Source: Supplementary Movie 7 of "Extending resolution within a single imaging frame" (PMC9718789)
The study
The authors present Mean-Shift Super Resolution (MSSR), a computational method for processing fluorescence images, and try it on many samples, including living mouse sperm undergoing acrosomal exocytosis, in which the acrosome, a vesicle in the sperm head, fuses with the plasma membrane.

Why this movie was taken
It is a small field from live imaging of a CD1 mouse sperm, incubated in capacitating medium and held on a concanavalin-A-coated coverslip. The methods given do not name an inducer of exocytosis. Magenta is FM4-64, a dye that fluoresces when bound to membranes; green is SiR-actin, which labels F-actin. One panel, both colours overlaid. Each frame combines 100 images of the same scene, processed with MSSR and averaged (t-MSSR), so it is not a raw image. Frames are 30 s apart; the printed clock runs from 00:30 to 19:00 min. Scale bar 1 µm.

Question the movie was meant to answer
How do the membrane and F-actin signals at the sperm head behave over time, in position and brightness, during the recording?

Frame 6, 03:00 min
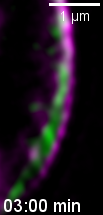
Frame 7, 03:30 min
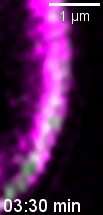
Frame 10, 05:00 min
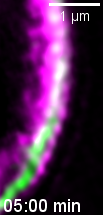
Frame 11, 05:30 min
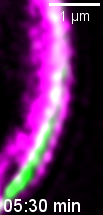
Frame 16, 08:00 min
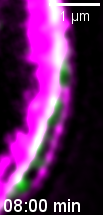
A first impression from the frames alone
Inner-membrane labelling reaches the hook-side stretch about two minutes after the upper stretch, too slow for free dye diffusion in one open compartment. Frames: at 03:30 the broad FM4-64 band appears mainly in the upper and middle margin. The membrane inside the lower actin cable becomes strongly labelled only at 05:30-06:00, about 1-1.5 µm away. Established knowledge: a small dye in water, or in a continuous fluid membrane, normally covers this distance in seconds. Inference: the delay suggests fusion spreading in steps, a lumen still divided by gel-like matrix, or a diffusion barrier in the acrosomal membrane, rather than dye simply spreading from one early pore. That the second step is absent from the midpiece supports local control. This goes beyond the notes, which left lumenal spread from higher pores open without considering its speed.

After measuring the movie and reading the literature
Sperm cap membrane brightens in two steps
In the one mouse sperm filmed, the membrane dye in the acrosome brightened along the whole margin in one frame, then again about two minutes later, with the part near the hook ahead of the rear by one 30-second frame, so the label did not creep slowly from the upper part down to the hook as first proposed.

This concerns one sperm and one event. Raw unsaturated images, a z-stack and a content marker, which any mechanism would need, were not available.

When the acrosome opens, FM4-64 from the medium can bind membrane that was hidden. The first reader saw the upper margin label at 03:30 and the hook-side stretch two minutes later, and inferred a barrier or divided lumen.

Two stages are present. Red signal jumps between frames 6 and 7, stays level to frame 10, and rises again over frames 11-12. The second rise is limited to the dorsal acrosome, septum-like streak, apical ventral edge and tip; midpiece, neck and middle ventral membrane stay within about 5%. The noisier single-frame movie flickers and does not show a flat plateau.

The proposed order is not what the pixels show. The inner band rises in the same frame at 5 of 5 levels. The hook side gains less in this first stage (about 50-70% of plateau against 80-88%), which can look like a late arrival. Its label is also concentrated at the actin depth and later splits into an outer line and an inner band.

In the second stage, the share complete at 05:30 is near zero over the rear 3 um, about 45% mid-way and 72-94% at 5-6 um; 13 of 14 bins fit this order, while the most apical lags at 38%. With near-saturated pixels excluded the trend persists, but under the strictest exclusion it is uneven. The gain-independent apical/rear ratio peaks at that frame in both processed versions, which share raw bursts. So the second stage is hook-first, and 30 s sampling gives only an upper limit on its duration. The slow-diffusion argument falls.

The first jump coincides with a 2.1 px shift and brightening of the whole cell, so refocusing or movement may contribute; the second has no such shift. The gap is near the resolution of 117 nm pixels and may be sharpened by processing (inference).

The source reports an overall rise below the F-actin fringe and explains it by exposed inner acrosomal membrane. Figs 9b, S33 and S34 skip 03:30 to 06:00. Directional, multistep fusion in mouse acrosomes is published with calcium and content reporters (PMC9046242), and gradual matrix dispersal with swelling by cryo-tomography (PMC8708559).

I conclude that this is a plausible single-cell case of known staged exocytosis, running opposite to the claimed direction; its cause is untested.

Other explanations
1) The reader's version: label moves from upper margin to hook over two minutes because of a barrier or gel. Against: the hook side rises in the same frame as the upper margin (5 of 5 levels), and the second step is hook-first. This meets the reader's refutation test, on processed not raw data. For: the first step is weaker near the hook (0.5-0.7 of plateau). <10%.

2) Focus or tilt change. First step: plausible contributor (2.1 px shift, correlation 0.83, all regions brighter), about 50%. Second step: no shift, and midpiece, neck and middle ventral membrane unchanged, but a small local tilt or swelling of the apical end cannot be excluded, 15-20%.

3) MSSR and display non-linearity. MSSR is rescaled to the image maximum and red saturates. It can sharpen the gap and exaggerate a modest rise, and may explain the uneven strict-pixel gradient. It does not readily explain a step limited to the acrosome or the frame-11 ratio peak. 25% as main cause of the second step.

4) Swelling or membrane shedding changing geometry, with no newly labelled membrane. Favoured by the fading gap and deepening inner band. Compatible with the best reading; 30%.

5) Light-induced damage during each 3 s burst: no unilluminated control; cannot be excluded.

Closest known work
Nearest, opened in passages: PMC9046242 (AcroSensE). Live mouse sperm show several directions of spread for acrosomal calcium and membrane fusion (tip to rear, rear to tip, diffuse and others), with intermediate steps. Same: directional, multistep exocytosis in one acrosome. Differs: calcium/content reporters, stimulated cells, no FM4-64. What is left as new: only a roughly two-minute plateau in membrane label, followed by a hook-first second rise, in one cell undergoing what the authors call spontaneous exocytosis.

PMC8708559 (opened in passages): cryo-tomography; gradual matrix dispersal, swelling intermediates, multiple fusion points, shed vesicles staying with the head. Same: staged opening. Differs: no live timing.

PMC10242118 (abstract only): in human sperm, pore dilation follows pore opening and leads to vesiculation, a possible basis for two stages.

Kim & Gerton 2003 (intermediate states in spontaneous mouse exocytosis) is cited in both opened papers but was not opened. The paper's ref 31 was looked for by a title recalled from memory and not found.

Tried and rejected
A first ray-traced contour of the whole head caught the scale bar, so a check is discarded; a check uses a masked, median-filtered outline. Mean intensity with saturated pixels was not trusted alone, so area above half-scale, unsaturated-pixel and within-frame ratio tests were added; the strict unsaturated-pixel set gave a less regular gradient. S8 and S9 (frames 1 and 14) cannot time the steps; they showed that the single-frame movies use the first image of each burst (S8 r=1.0; S9 green r=1.0, red 0.94). The first S9 image is dim in red (43 against 57-66), so single-frame levels are compared only as ratios.

